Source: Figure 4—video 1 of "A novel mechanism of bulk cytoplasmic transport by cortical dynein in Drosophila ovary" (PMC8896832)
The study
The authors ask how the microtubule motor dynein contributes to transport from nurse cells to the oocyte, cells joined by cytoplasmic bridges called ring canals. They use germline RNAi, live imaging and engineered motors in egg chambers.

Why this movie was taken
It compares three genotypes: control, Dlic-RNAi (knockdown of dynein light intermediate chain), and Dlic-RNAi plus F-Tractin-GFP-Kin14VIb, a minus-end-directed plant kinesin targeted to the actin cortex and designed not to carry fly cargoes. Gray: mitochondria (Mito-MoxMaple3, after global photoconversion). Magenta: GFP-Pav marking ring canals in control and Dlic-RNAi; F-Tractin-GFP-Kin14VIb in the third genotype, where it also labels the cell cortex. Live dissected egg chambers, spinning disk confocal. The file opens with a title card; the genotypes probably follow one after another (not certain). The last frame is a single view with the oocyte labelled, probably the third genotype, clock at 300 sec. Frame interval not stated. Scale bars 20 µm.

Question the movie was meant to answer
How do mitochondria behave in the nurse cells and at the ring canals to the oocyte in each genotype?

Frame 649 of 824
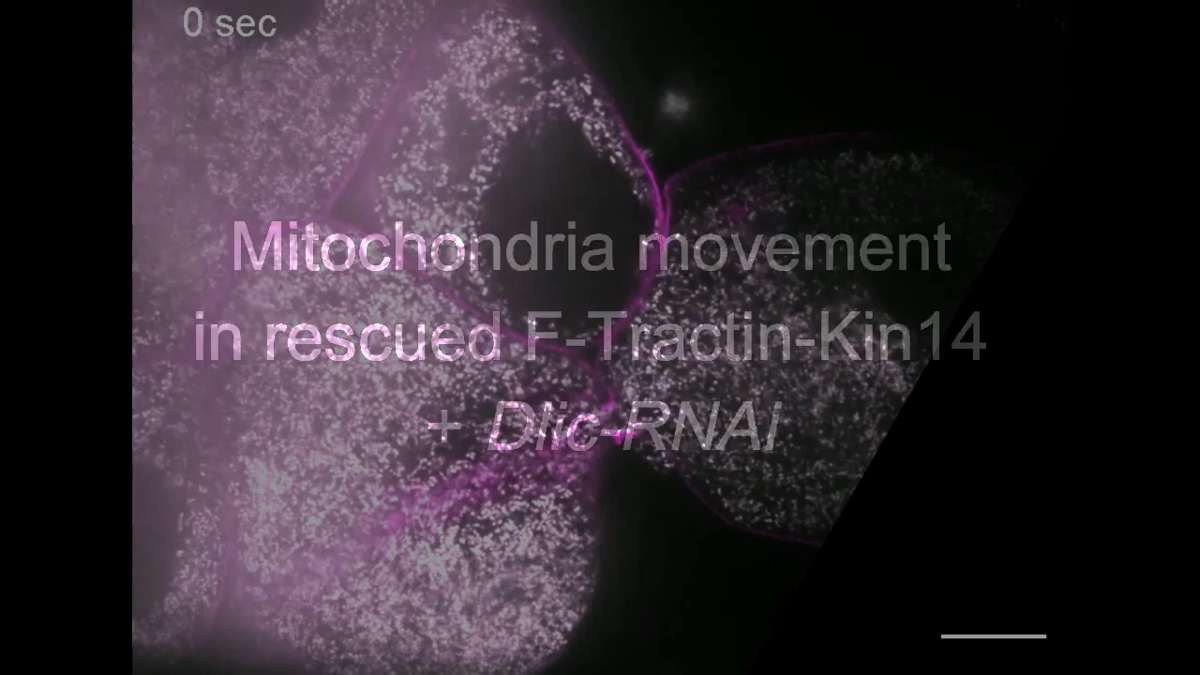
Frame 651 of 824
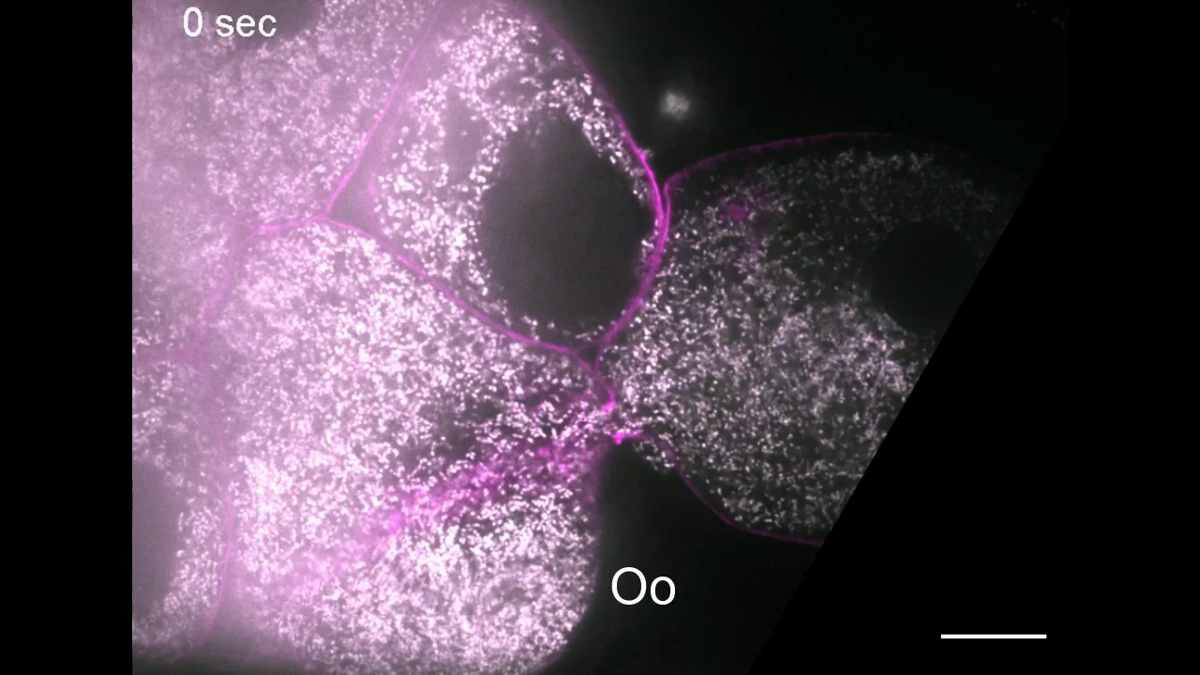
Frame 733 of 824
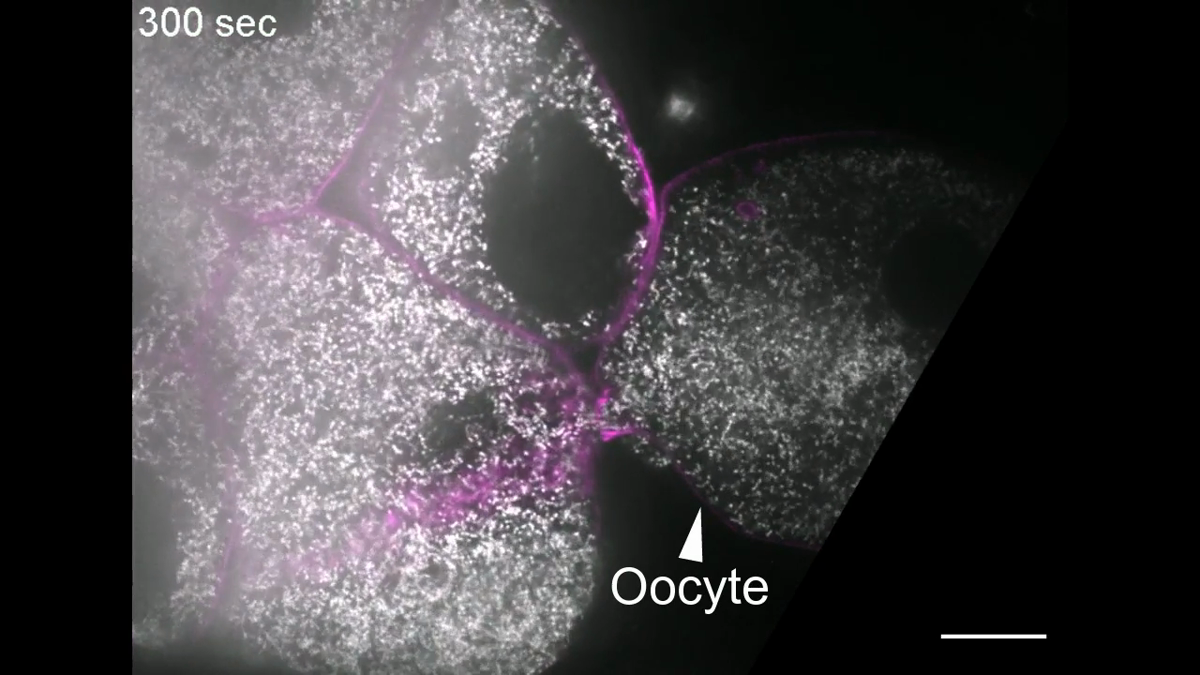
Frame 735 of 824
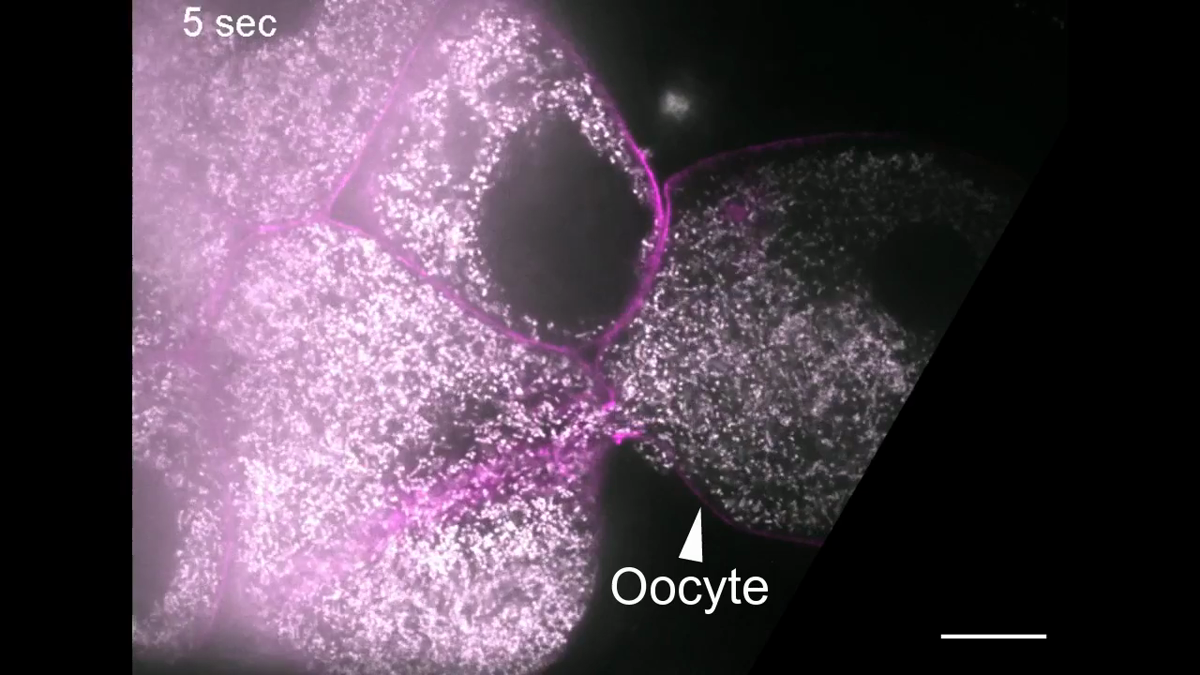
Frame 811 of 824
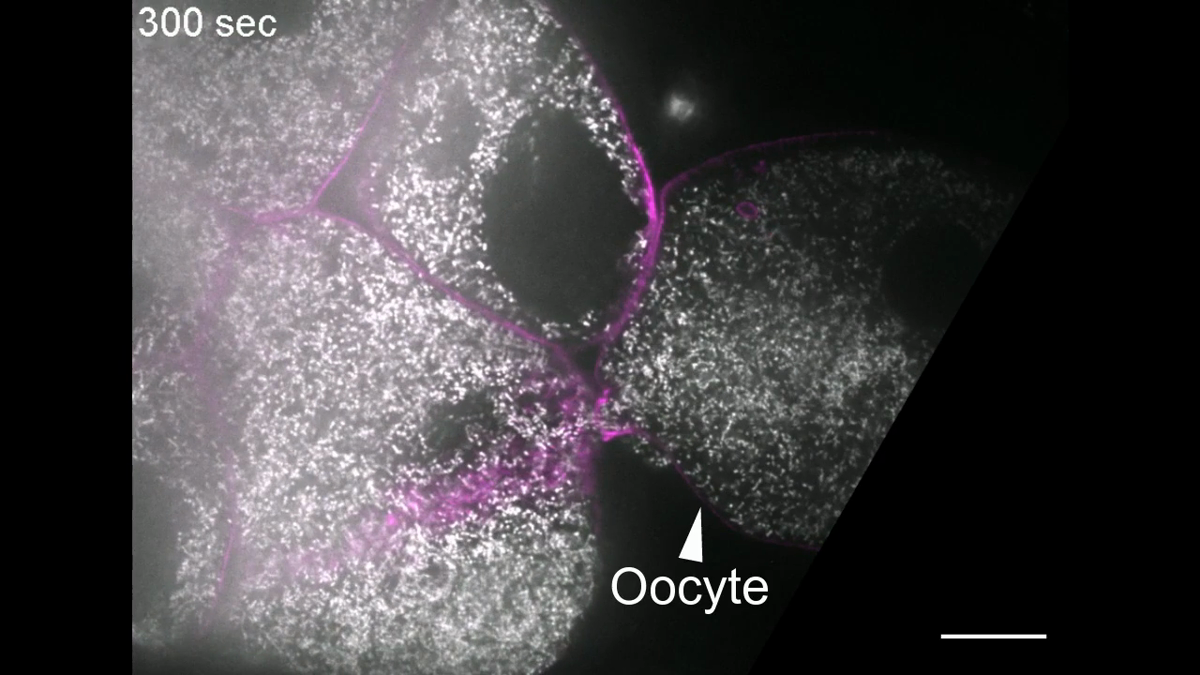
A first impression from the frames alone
Mitochondria move more slowly in the rescued canal than in the wider oocyte beyond it, the reverse of control. Seen in frames, using the notes' estimates: control mitochondria speed up in the canal (about 0.2-0.3 µm/s) and slow beyond it (about 0.1 µm/s), as fluid squeezed through a neck should. In the rescued chamber they move at about 0.03-0.04 µm/s in the gap but up to about 0.08 µm/s inside the oocyte early in the run, with no resolvable inflow on the nurse-cell side. Established knowledge: conserved flow through a narrowing should be fastest at the neck. Inference: the oocyte motion may be partly the oocyte's own streaming, which draws mitochondria away from the canal, or the main inflow may use another canal or plane. Motors on the canal actin could also hold microtubules and slow material near the rim. Rescued oocyte motion and rescued delivery through the canal may therefore be different things.

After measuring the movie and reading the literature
Rescued canal flow only looked slower than oocyte's
In the one fly egg chamber rescued with a plant motor, mitochondria near the canal were not slower than those deeper in the egg cell once still material was discounted; speed merely fell off less with distance than in most control measurements.

The tests that would settle this cannot be run here: a 3D flow map, more rescued chambers, and suppression of the oocyte's own streaming. There is one rescued chamber, in one plane, played twice.

The first reader saw mitochondria creep through the rescued canal and move faster in the oocyte beyond, the reverse of control. The numbers can be reproduced with some methods. Spot tracking gives 22-47 nm/s in the canal and 37-67 at its mouth. One canal box over 150 s stays at or below the oocyte boxes in 5 of 5 repeats. The ring plane itself reads about 40.

But these measures mix moving mitochondria with still ones. The tracker makes a control canal look no faster than its mouth, and uncorrected correlation gives nearly zero in the control canal. One control also reads 40 at its ring plane, with about 240 just beyond. Synthetic tests show static texture lowering apparent speed, and that removing it restores the true value. With it removed, the fastest box within about 6 µm of the ring beats the boxes 9-13 µm inside the oocyte in 5 of 5 windows: 60-126 against 51-100 nm/s. The reversal therefore does not stand, though the average right at the ring plane is slow.

What remains is narrower. In the rescue, far speed is 0.60-0.84 of near speed. In controls it is at most 0.42 in 18 of 20 windows from four chambers; the other two windows, 0.63 and 0.70, come from the slow late part of one control. Windows overlap in time, so these counts describe movies, not independent samples. Rescued speeds near and far both fall inside the control range. So neither weak rescue nor extra oocyte flow is shown.

Cause is untested. Stage 9 oocytes have their own flow, about 20 nm/s by PIV, which could flatten the fall-off. Early vectors fan out from the canal, as inflow would. Another canal may contribute. Braking by the canal motor has little support, because only the lower rim is slow.

The nurse cell beside the canal is nearly still here (5 s texture correlation 0.94, against 0.33 in control), while the paper calls nurse-cell mitochondria highly motile; a control movie is also nearly still upstream. The paper reports no rescued speed or profile in text or figures viewed.

Verdict: mainly a measurement effect, with a modest one-chamber residue.

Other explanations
1. Oocyte's own flow adds to inflow. FOR: shallow fall-off; vectors turn and change with time; stage 9 intrinsic flow is published at about 20 nm/s by PIV. AGAINST: early vectors fan out from the canal; early far speed (71-100) exceeds that value but equals this movie's control (61-119). Missing test: streaming suppressed; cannot be run. About 0.3 as a contributor.
2. Main inflow by another canal or plane. FOR: upstream plane still. AGAINST: upstream 0-30 also in control fig3-video1. Missing test: 3D map. About 0.25.
3. Off-centre section. FOR: single plane, slow ring plane. AGAINST: gap about 6.3 µm (read from a check frames) near the paper's 6.5 µm. About 0.2.
4. Canal motor holds microtubules or brakes the rim. FOR: lower rim slow. AGAINST: upper strip not slow; wall drag suffices; microtubules unlabelled. About 0.05.
5. Declining sample. FOR: near speed falls 126 to 60. AGAINST: this movie's control and fig3-video1 also fall. Explains time course only, about 0.3.
Rivals can coexist.

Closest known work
PMC8896832 (source, opened): same chamber; qualitative resemblance to control and control canal speeds. Left as new: only the near/far ratio in one rescued chamber.
PMC5688094 (opened): stage 9 oocyte flow 20 ± 6 nm/s by PIV (36 ± 15 in 3D), microtubule-dependent. Same: oocyte motion apart from inflow. Differs: no canal profile, no kinesin-14.
PMC13622435 (opened): stage 10B streaming model; no canal profile in passages read.
PMC8106954 (search opening only): canal size; no flow seen.

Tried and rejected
My first version called the loss of the canal peak firm in 4 of 4 controls and the inflow weak. Both withdrawn: rescue keeps a modest peak in 5 of 5 windows, 2 of 20 control windows overlap, and rescued speeds lie within the control range. It also mixed total speed for the rescue with axial speed for some controls; a check uses both: axial ratios are 0.50-0.79 in rescue, and in controls 0.50 and 0.67 in the same two fig3-video1 windows, at most 0.43 elsewhere. Also rejected: uncorrected correlation; tracking as judge; drift (nurse cell 0-10); second loop as repeat; still upstream plane as rescue-specific.

